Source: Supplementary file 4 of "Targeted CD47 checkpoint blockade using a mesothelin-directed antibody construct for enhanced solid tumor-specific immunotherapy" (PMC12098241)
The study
The authors built an antibody (LicMAb) that binds mesothelin, a protein on some tumour cells, and carries SIRPα domains that bind CD47. They test it with human immune cells on cancer cell lines and on organoids grown from patients' epithelial ovarian cancer.

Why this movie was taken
It is live-cell imaging of patient-derived organoids co-cultured with freshly isolated human NK cells, most likely with the M4F5 LicMAb. The file's caption does not state the treatment or donor line, so the condition is not certain. The related assay used 5 NK cells per target cell, 50 nM antibody and IL-2. Single panel, greyscale transmitted light (the paper describes phase contrast), no fluorescent marker. The round bodies are organoids. Red arrows are drawn at fixed positions; the caption does not explain them. The printed clock runs from 0:00:00 to 21:10:08 (read as h:min:s), 89 frames, about 14 min apart if evenly spaced. Scale bar 200 µm.

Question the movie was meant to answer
What happens to the organoids over time in this co-culture, when, and where in the field?

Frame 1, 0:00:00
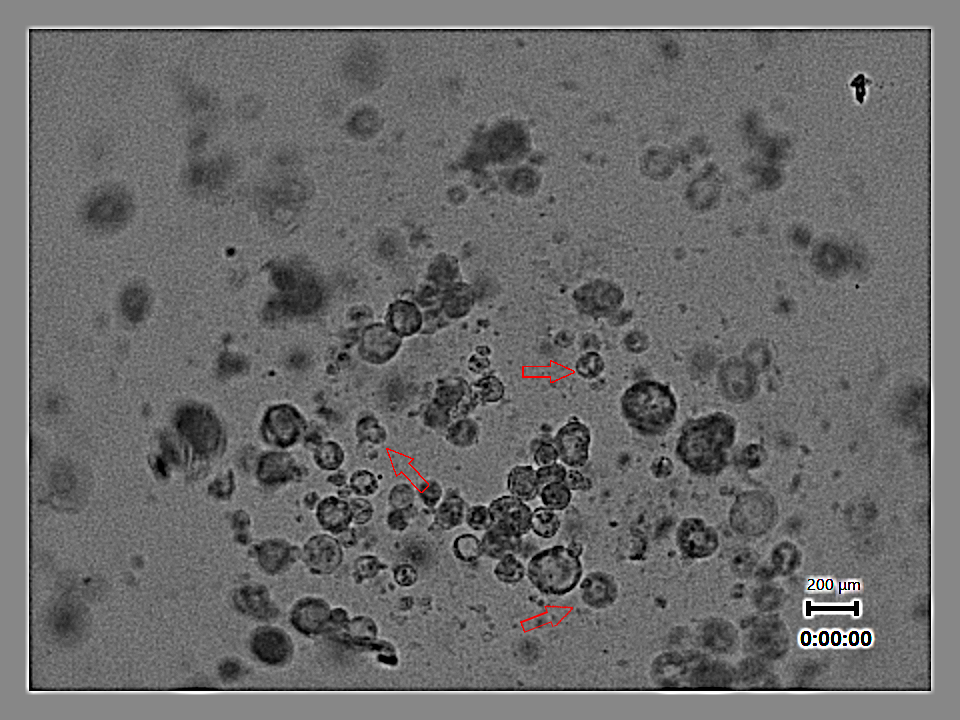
Ovarian cancer cells from a patient have grown into three-dimensional organoids, sharing the well with NK cells from blood or another human source. Tumour cells in such organoids adhere through junctions and often form an epithelial wall around a fluid-filled lumen. That fits the bodies here, roughly 80 to 240 µm across: some have a dark rim and paler centre, while others look solid or lobed. They lie at several depths, so blurred outlines reflect focus rather than damage.

If LicMAb is present, its mesothelin arm and SIRPα domains should bind tumour cells carrying mesothelin and CD47, leaving its Fc to engage CD16 on NK cells. An engaged NK cell releases perforin and granzymes, killing its target. CD47 blockade is best known for freeing macrophages, but activated NK cells can also carry SIRPα (PMC9991911), so here the SIRPα domains may both strengthen binding and lift a brake on the NK cells. IL-2, if added as in the related assay, would sustain NK activity.

At the start, most in-focus organoids, including those near the arrows, are rounded and bounded, so their walls are still largely intact. A few are already granular or irregular, a baseline to remember. NK cells, under about 10 µm, are barely resolvable; the scattered specks could be NK cells, single tumour cells or debris, so contact and killing cannot yet be claimed.

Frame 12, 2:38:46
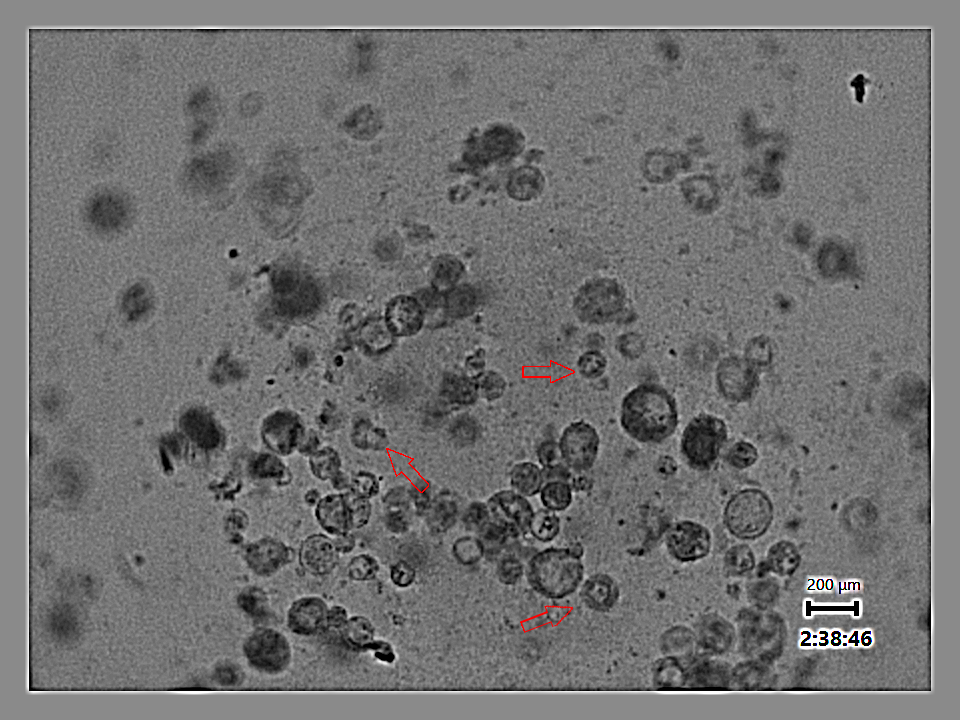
A fine granular haze is gathering in the middle of the organoid field, and the small organoids there are the first to lose their outlines. The haze appears between about 1:10 and 1:40 and thickens steadily. The cluster of small organoids in the open centre, crisp at the start, has blurred into a granular smear, and a row just below it fades too. NK cells collecting among these organoids could produce the haze, with early loosening of walls beneath it. However, several organoids at the upper and right edges sharpen over the same period, so centre and periphery have probably shifted in depth, and killing cannot be claimed.

Most organoids elsewhere still hold together, including the round, bounded ones beside the upper and lower arrows. The large lobed organoid on the right side of the main group becomes more compact and darker, its width falling from roughly 230 to 180 µm. Its cells may be contracting together, its lumen may be losing fluid, or it may simply have turned. The small two-lobed organoid at the left arrow was sharply outlined at about 1:10 and now has a fainter, uneven wall, perhaps only through focus. To its lower left, two neighbours already touching at the start press more closely together; fusion is not shown.

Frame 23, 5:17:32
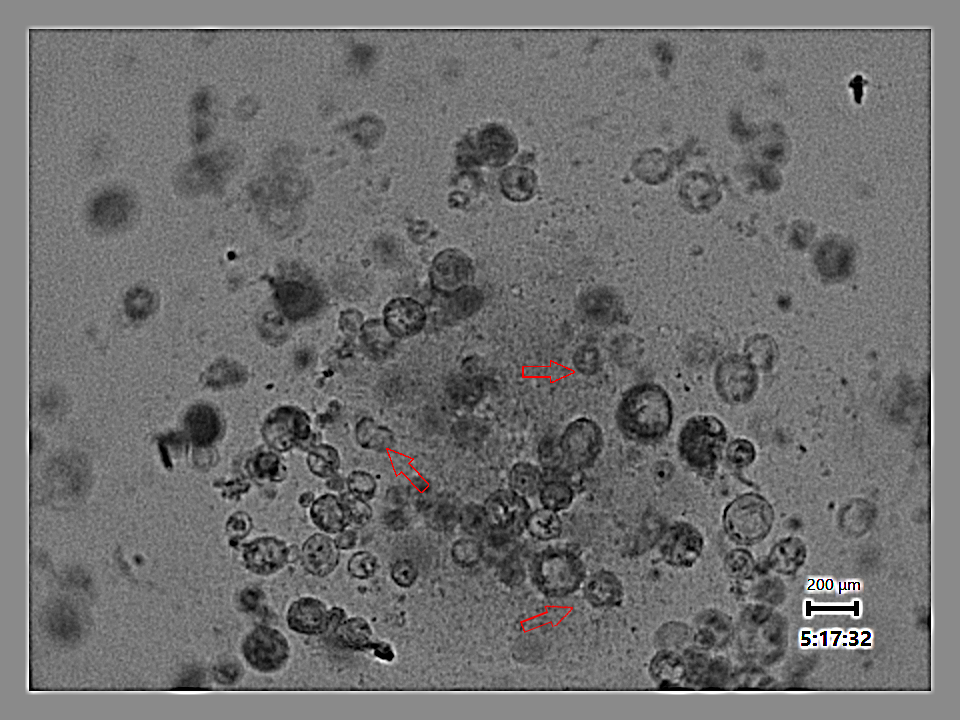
The granular haze has become a broad zone, and the central cluster of small organoids inside it no longer shows separate outlines, lost by about 4:30. The haze is densest in the centre, and its faint edge has reached roughly 650 µm or more outward since about 4:00. NK cells accumulating, tumour-cell fragments, or both could form it; no individual contact or lysis can be seen.

Most organoids outside the centre keep their walls. The upper-arrow organoid has gradually lost its dark, sharp outline and looks paler, though hardly smaller. Its cells may be losing cohesion, but its neighbours blur too, so a depth change could contribute. The lower-arrow organoid has a less distinct pale centre and a slightly uneven edge, which could mean that cells are loosening or the lumen is filling. The left-arrow organoid shows a clear two-lobed rim again, so its earlier fading was probably focus.

Two organoids change differently. One at the upper margin enlarges from about 125 to 170 µm and gains a ring-like wall: its lumen may be swelling, though its equator coming into focus would also sharpen it. In the compacted right-hand organoid, a dark core now stands apart from an outer rim, as if cells were pulling away from the wall or dying inside it.

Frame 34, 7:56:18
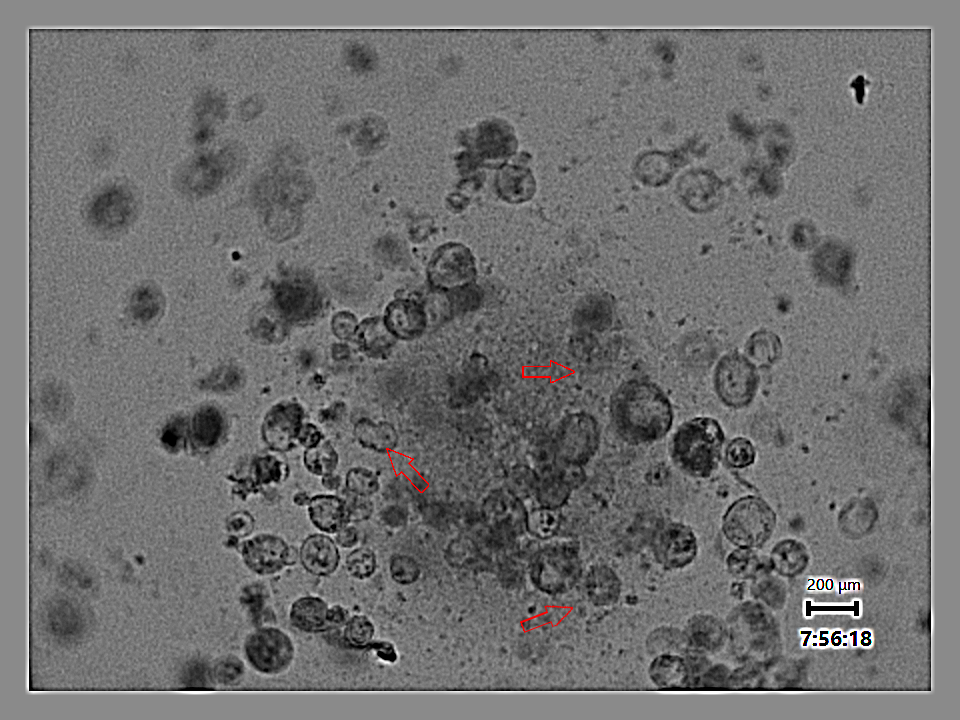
Organoids within the central granular zone are losing cohesion, while most at the periphery keep their walls. The upper-arrow organoid fades progressively, its rim already broken up by about 6:44, and is now only a faint granular patch that has shifted about 50 µm away from the arrow. Small organoids in the lower central group also merge into one dark mass. The large organoid at the zone's right edge begins to change from one side: its inward wall smudges from about 7:00 while its outward wall stays dark and sharp. The lower-arrow organoid still holds together, but its edge has become rough and granular, with small particles beside it.

This regional, one-sided pattern makes a uniform focus shift less likely, although local depth changes or overlying material could still hide walls. NK cells gathering in the centre could be releasing perforin and granzymes, so that dying tumour cells detach and add to the granular material; in pancreatic organoids with NK cells, complete disintegration was seen within 24 h (PMC10375290). Neither NK contacts nor lysis is resolved, and without a control spontaneous breakdown remains possible.

The left-arrow organoid keeps a continuous, distinctly two-lobed rim: it is changing shape, not yet collapsing.

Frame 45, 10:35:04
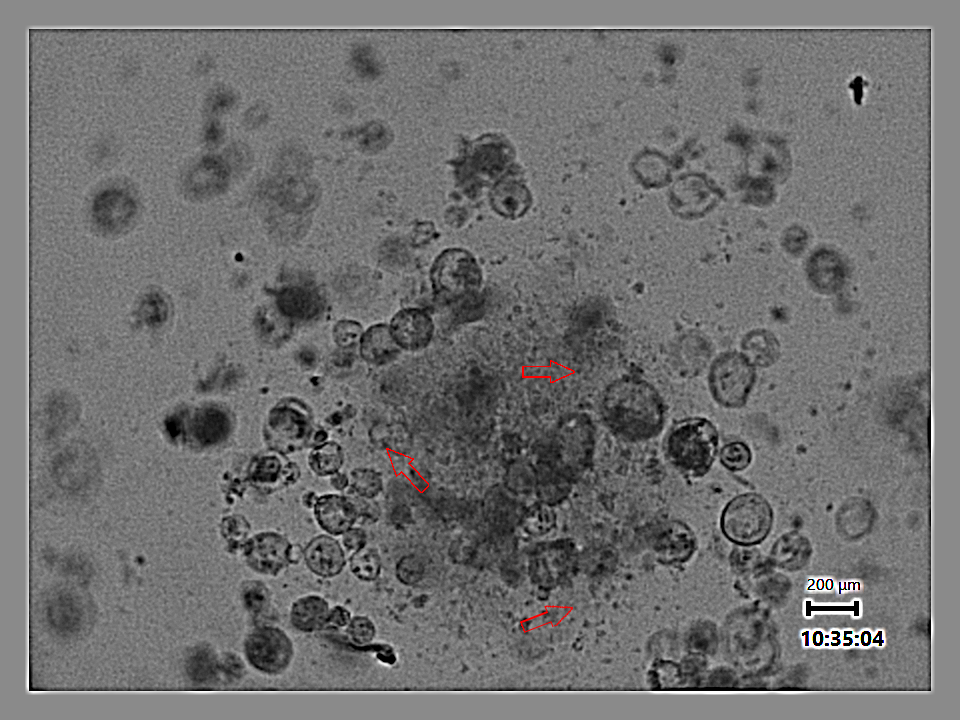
Organoid breakdown is reaching farther from the centre, and the organoids at the left and lower arrows are now failing too. The left-arrow organoid kept its two-lobed rim until about 9:00, then lost it over roughly the next hour, leaving a faint, broken outline, so its earlier shape change probably preceded collapse. The lower-arrow organoid is drawn about 80 µm inward as it dissolves from a rough but bounded body into a granular patch by 10:35. The larger organoid beside it keeps its rim until about 10:06, then turns ragged.

The granular zone has thickened rather than widened, so both organoids fail inside haze that had already reached them. That delay fits NK cells accumulating and killing wall cells until too few junctions remain to hold the structure. Covering by this material could also hide walls, but organoids just outside the zone stay sharp, so a general focus shift is unlikely. The large organoid at the right edge keeps only a thin outline around a grainy interior. NK contacts remain unresolved.

Bordering organoids also start to move inward: those above the zone and at the upper left shift about 40 to 65 µm, while the lower left hardly moves. The surrounding matrix may be deforming, or contacting clusters may be pulling on one another.

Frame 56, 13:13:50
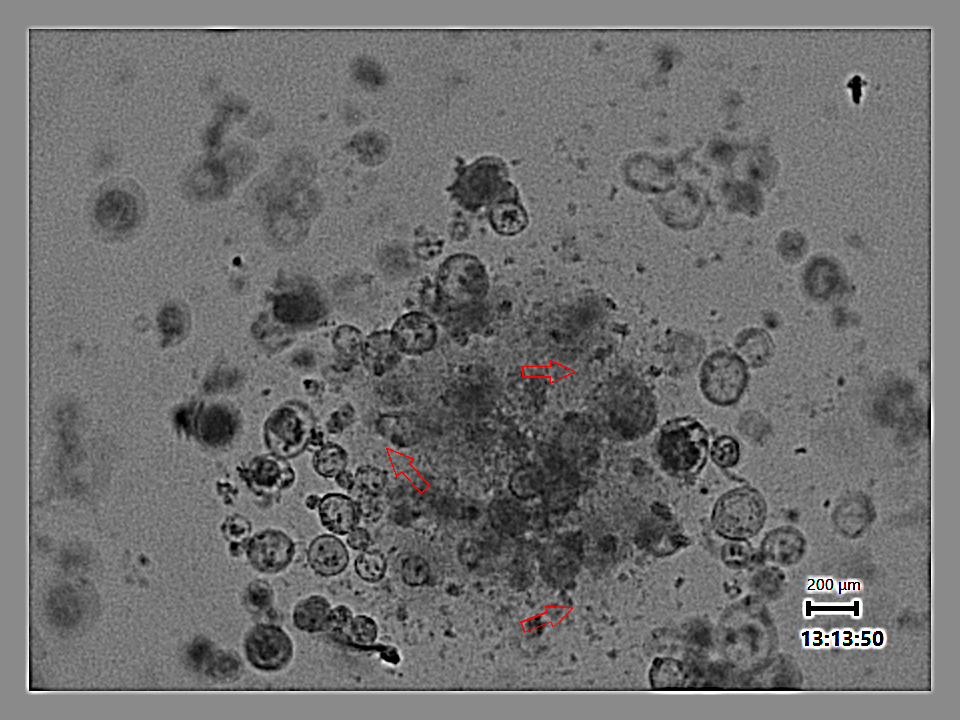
The damage now overtakes the large organoid at the right edge of the granular zone, so its long survival was delay rather than resistance. Its inward wall was already indistinct; the thin outline that remained after about 11:00 fades, last on the outward side, and by 13:13 it is a grainy mass with only a soft outer edge. That one-sided order fits attack by NK cells from the centre, although material lying over it could look similar. The organoid at the zone's lower right edge also loses its round shape and turns ragged.

Bordering organoids keep shifting toward the centre, those at the top by about 60 to 80 µm, one at the far upper left by nearly 90 µm and right-hand ones by about 30 to 60 µm. Contacting cell clusters may be pulling on a shared matrix, or the matrix may be sagging as the centre breaks down; drift of the whole field would not converge.

The left-arrow organoid still keeps a partial outline, so its collapse is incomplete. Many organoids farther left retain clear walls, so destruction remains regional. NK contacts are still unresolved.

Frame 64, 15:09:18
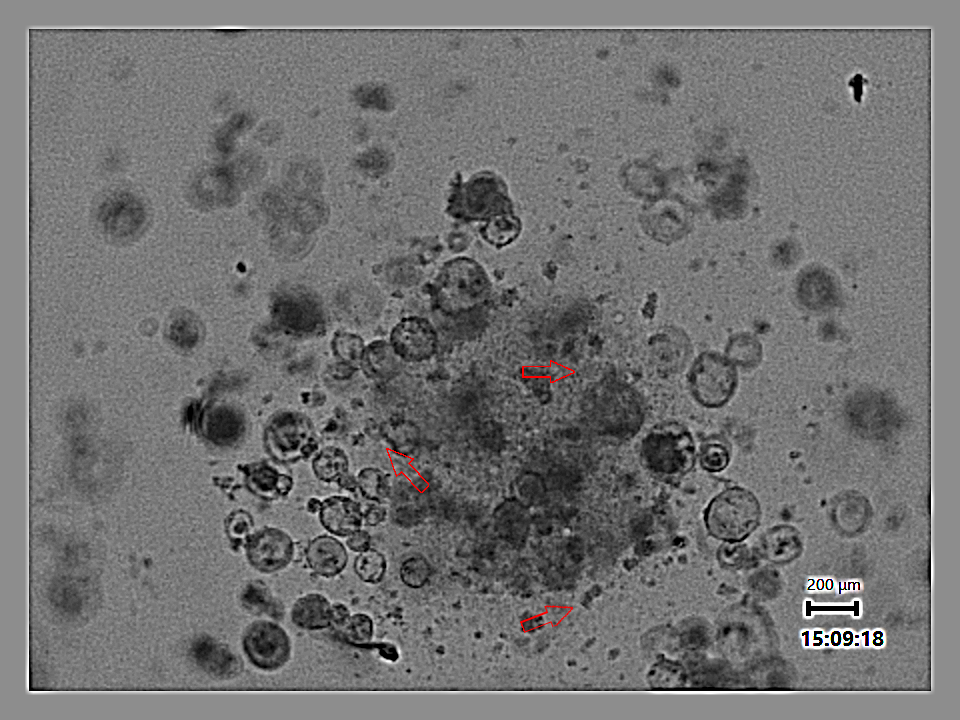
The breakdown has slowed from a spreading front to further decay of organoids already damaged, and the granular zone is no denser than it was at 10:35. The left-arrow organoid loses most of its remaining outline, and the ragged organoid at the zone's lower right edge is reduced to separate dark clumps. The large right-edge organoid stays a soft, grainy mass.

Small clumps, many about 30 to 60 µm, lie around the upper margin and shift between frames; two at the upper right meet and join by about 15:00. They are too large for single NK cells; they could be NK clusters, which IL-2-activated NK cells often form, or detached tumour cells.

Organoids keep moving inward: those at the top and right by about 30 to 60 µm, and those at the upper left, upper right and far right by about 70 to 90 µm. Because the far-right one is blurred and well outside the granular zone, a deforming shared matrix now seems likelier than direct pulling between neighbours. Most bordering organoids, including the round and slightly oval ones at the right, remain bounded and keep their shape.

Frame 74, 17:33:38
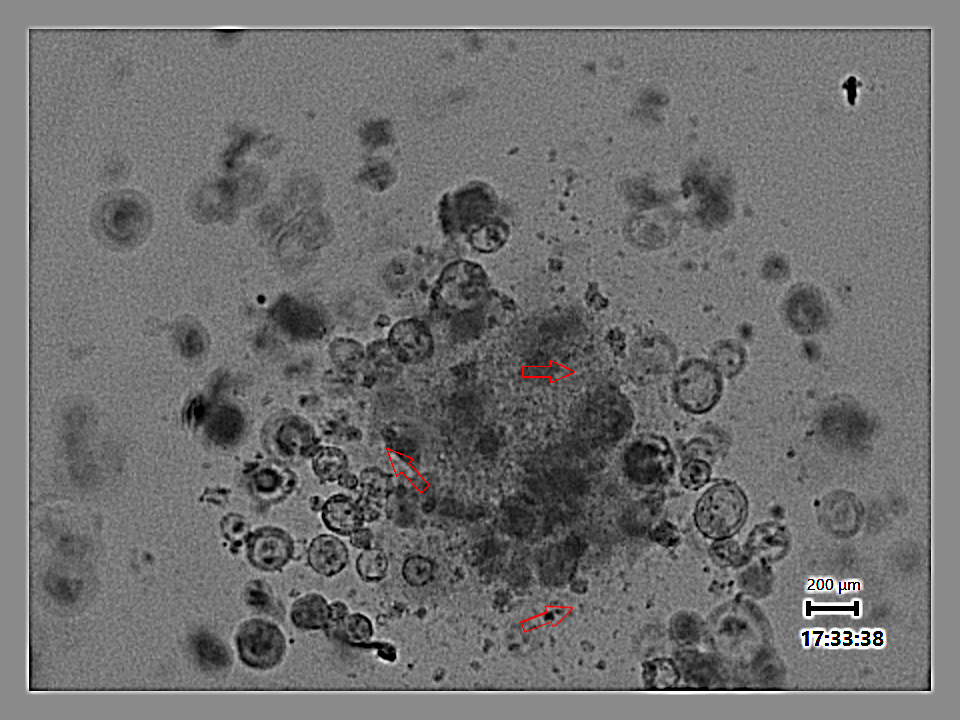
The broken-down centre is now condensing while its margin still erodes slowly: tumour-cell remains, probably mixed with NK cells, pack into darker, lobed masses, especially along its lower half, and the large right-edge organoid stays a grainy lump within it. Killed cells that still stick together, or NK cells aggregating around them, could produce this. At the margin, a small bounded organoid beside the left arrow turns clumpy, and one in the upper-left row becomes ragged.

One clump beyond the upper right margin moves about 200 µm inward, to the zone's edge, joining a smaller clump on the way. Nearby organoids move only about 60 to 80 µm, so the clump is probably not just carried by matrix; migrating NK cells could be moving it, although fluid flow is possible.

The inward shift continues from most sides but unevenly: top organoids move about 60 µm, right-hand ones mostly 45 to 90 µm, the blurred far-right one over 100 µm and a far upper-left one about 40 µm, while the lower left barely moves. The matrix may be slackening, or anchored more firmly at the lower left. Most bordering organoids keep their rims, and NK contacts remain unresolved.

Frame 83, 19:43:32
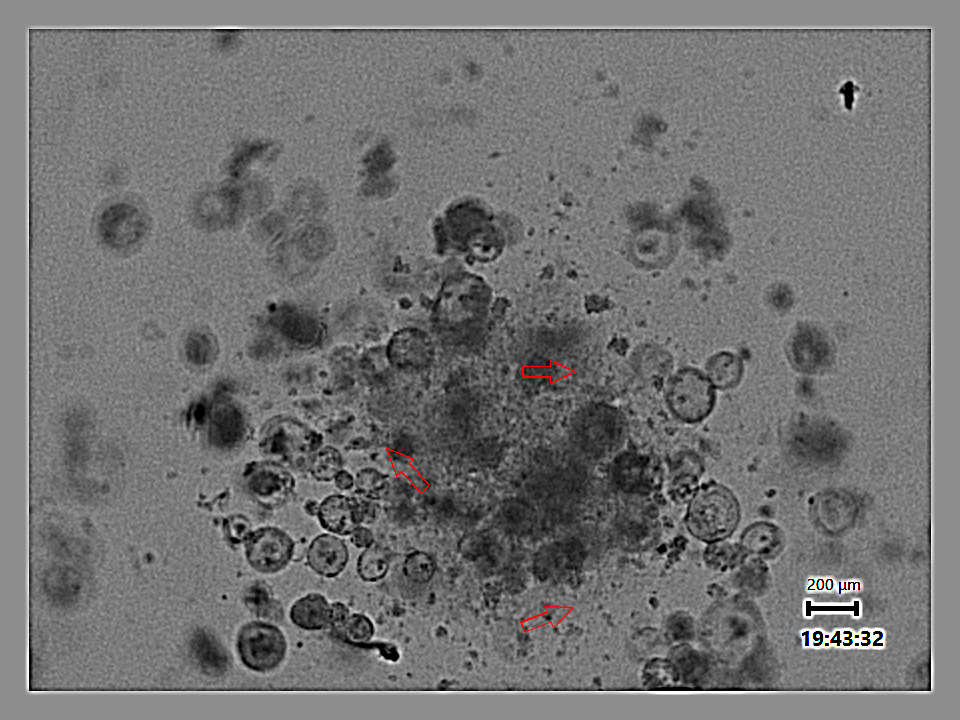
Damage is still reaching organoids at the edge of the broken-down centre, which condenses while its margin keeps eroding, only more slowly than the early front. The dark, rounded organoid at the right margin keeps a fading rim until about 18:45, then roughens into a grainy mass joined to the zone. Its small neighbour also turns ragged. At the upper left margin, two small organoids lose most of their outlines, and the large one at the upper margin loses its inward wall while its outward wall persists. The organoid beside the left arrow breaks up further.

Loose particles increase around the margins, and the clump at the lower right edge separates into pieces. Dying tumour cells detaching from weakened walls would explain both, though dispersing NK clusters could contribute.

Right-hand organoids still drift inward, by about 40 to 65 µm nearby and over 100 µm for the blurred far-right one. Several lower-left organoids keep clear rims and barely move, so loss remains regional. NK contacts are still unresolved.

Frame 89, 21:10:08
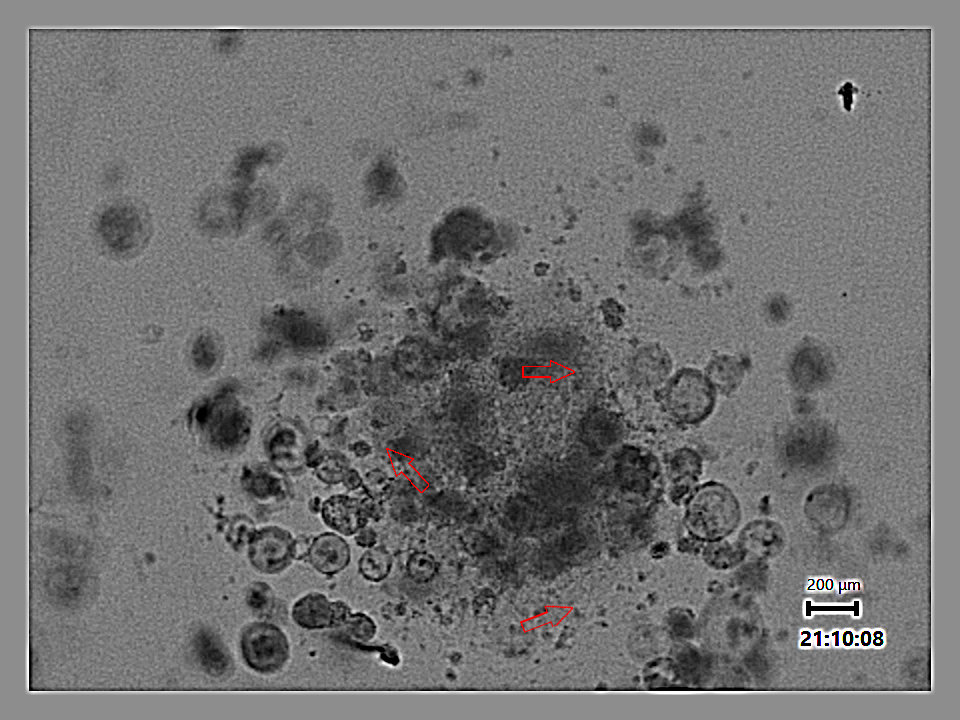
Killing, or at least organoid breakdown, is still advancing slowly at the end along the upper margin of the broken-down centre. Two organoids there, already dissolving on their inward sides, kept recognisable outer rims until about 20:41, then became grainy, ragged masses by 21:10. The small organoid paired with a larger one at the right also loses its sharp wall, while its partner stays bounded but roughens on its inward side. Organoids far above the centre blur at the same moment, so a depth change probably exaggerates the upper losses, but the inward-first erosion suggests real loss of cohesion. Loose granules also spread along the lower margin.

Two loose clumps at the upper right converge from nearly 200 µm apart and join by about 20:27. Sticky NK clusters or detached tumour cells could do this.

Many lower-left organoids remain bounded after 21 hours. The movie therefore shows regional, centre-outward destruction, consistent with NK killing starting where NK cells perhaps accumulated; without resolved contacts or a control, neither NK killing nor a LicMAb effect is proven.

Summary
Patient-derived tumour cells hold together as organoids, many with an epithelial wall around a lumen, and added NK cells must reach that wall to attack it. If LicMAb is present, it should link mesothelin and CD47 on tumour cells to CD16 on NK cells, promoting granule release. Cell death and lost adhesion would then dismantle the wall.

A granular haze, possibly NK cells, began gathering centrally between 1:10 and 1:40, and the small organoids in the centre lost their outlines between about 2:10 and 4:30, although a depth shift may have contributed. The haze reached most of its extent by about 4:00 and then mainly thickened until about 10:30, while breakdown reached organoids progressively farther out. The large right-edge organoid lost its inward wall from about 7:00 and was grainy throughout by 13:13. From about 15:00 the front slowed, remains packed into darker masses, and marginal organoids kept failing until 21:10.

From about 8:00, organoids at the top, upper left and then the right moved clearly inward, while the lower left barely moved and many organoids there still have clear rims at the end.

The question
Organoids break down from the centre outward, and the breakdown is regional. The upper-arrow organoid fails by about 6:44 to 7:56, the lower-arrow one by 10:35, and the left-arrow one from about 9:00 to just after 15:09. The upper- and lower-arrow organoids also shift away from their fixed arrows while failing. Many lower-left organoids survive.

The movie answers what, when and where fairly clearly at the regional level (compare 0:00, 5:17, 13:13 and 21:10), but only partly for individual organoids, because overlying material and focus hide some walls. It does not show the cause: NK contacts and death are unresolved and the treatment is uncertain. No usable control is available: one companion movie covers only 43 min, and the other, of unknown condition, develops a similar central haze. In pancreatic organoids, apoptosis rose somewhat even without NK cells (PMC10375290), so a control matters.

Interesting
1. Organoids converge on the damaged centre, some by more than 300 µm, including ones well outside it. The matrix may be contracting or slackening as the centre breaks down. Movement is clear; mechanism is uncertain. Beads embedded in the matrix, with and without NK cells or myosin inhibition, would test this.

2. Small organoids just below and left of the damaged zone keep their rims to 21:10 while neighbours collapse. They may lie at another depth, meet fewer NK cells, or carry less mesothelin or CD47. Survival of the rims is fairly certain; resistance is a guess. Labelled NK cells, three-dimensional imaging and antigen staining afterwards would separate these.

3. Some bordering organoids show a dark core apart from a paler ring, clearest in the large right-hand one from 5:17 until it fails near 19:00, and at the left by 13:13. Another at the upper margin enlarges from about 125 to 200 µm by 10:35 before failing. Cells may be retracting from the wall or dying into the lumen, and lumens may swell. Confidence is low to moderate, because phase halos and focus can look similar. Laminin, actin and active caspase-3 imaging would help.

